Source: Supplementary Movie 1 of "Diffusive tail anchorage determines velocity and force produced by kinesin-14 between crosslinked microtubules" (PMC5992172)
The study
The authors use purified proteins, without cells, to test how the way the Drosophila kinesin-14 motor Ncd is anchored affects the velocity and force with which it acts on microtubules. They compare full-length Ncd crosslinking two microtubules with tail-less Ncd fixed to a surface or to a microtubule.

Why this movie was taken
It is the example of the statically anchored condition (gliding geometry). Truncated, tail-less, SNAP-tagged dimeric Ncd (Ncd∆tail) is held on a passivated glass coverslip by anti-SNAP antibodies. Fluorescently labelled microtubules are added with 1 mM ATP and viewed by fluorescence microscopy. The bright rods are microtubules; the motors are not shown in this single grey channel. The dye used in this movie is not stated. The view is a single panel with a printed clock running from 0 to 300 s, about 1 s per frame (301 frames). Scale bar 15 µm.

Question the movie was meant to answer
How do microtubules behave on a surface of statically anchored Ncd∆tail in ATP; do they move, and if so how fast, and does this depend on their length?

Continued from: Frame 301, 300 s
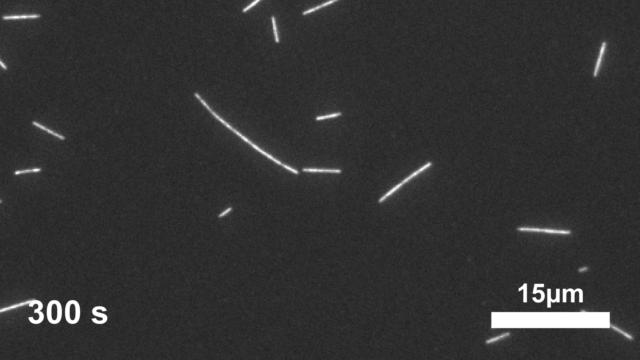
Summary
Tail-less Ncd dimers, held rigidly to the glass through antibodies, push microtubules along their axes with their heads. Each dimer probably strokes and releases, so motors must take turns. By 18 s every trackable filament glides at constant length, neighbours heading different ways, presumably according to their own polarity. Most hold 0.23–0.29 µm/s until 300 s, with no clear reversal and no sign of fuel exhaustion. Local slowing interrupts this: one 6–7 µm filament drops to about 0.1 µm/s at roughly 10 s and creeps until 76–77 s, another filament pauses at 104–108 s, and a 5 µm one drags until about 226 s, before each recovers. Microtubules land from solution at 46, 112–113 and 156–160 s and glide within a second or so. Fragments of about 1 µm are lost at 34–35 and 158–159 s, probably by detaching, and a 1–2 µm one lifts and is recaptured at 266–268 s. Filaments cross repeatedly, for example at 56–90, 137–150 and 272–300 s, without lasting capture, as expected without tails. Fragments of 1–2 µm swivel widely, whereas longer filaments hold course or curve gently.

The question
Microtubules on statically anchored Ncd∆tail do move: they glide continuously at a typical 0.26 µm/s, and the movie shows this clearly. It answers the length question partly. Throughout, filaments of about 1 to 17 µm share one speed range; averaged over the movie, every length class lies at 0.26–0.27 µm/s. The three longest filaments stay mostly at 0.24–0.27 µm/s, while short ones scatter more widely around the same value. This argues against strong length dependence, but a weak trend could hide within local slowing and measurement error, and only three filaments are very long. Polarity is unmarked, so plus-end-leading motion is inferred. Force, and comparison with full-length Ncd, lie outside this movie.

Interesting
First, individual filaments slow or pause, then recover while neighbours keep gliding. Releasable tethers, such as inactive heads or sticky patches, are likely; gaps in active motors are possible. The longest slowing began just as a short fragment swung into line along the filament, but it outlasted the departure of that fragment and of a second one, so riders are not enough to explain it. I am confident of the slowing, not its cause. Mapping whether slow spots recur, adding known fractions of inactive Ncd and imaging labelled motors would separate these.

Second, 1–2 µm fragments pivot sharply while still in focus, one by about 60° within some 2 s near 253–255 s, usually without lasting loss of speed. Probably only one or a few heads hold them. The two probable detachments and the brief lift-off at 267 s, all in fragments of 1–2 µm, fit the same idea. I am fairly confident of this; varying motor density while measuring swivelling and detachment would test it, and might estimate attachment spacing.

Third, contact sometimes turns or brakes a short filament: a 2 µm fragment slowed to about 0.18 µm/s at the near-vertical filament around 219 s, and that filament slowed too, from about 212 s. Steric obstruction is plausible, but my confidence is low because similar turns and slowing occur without contact, and the near-vertical filament stayed slow after the fragment left. Many scored crossings, with polarity-marked filaments and varied motor density, would test it.

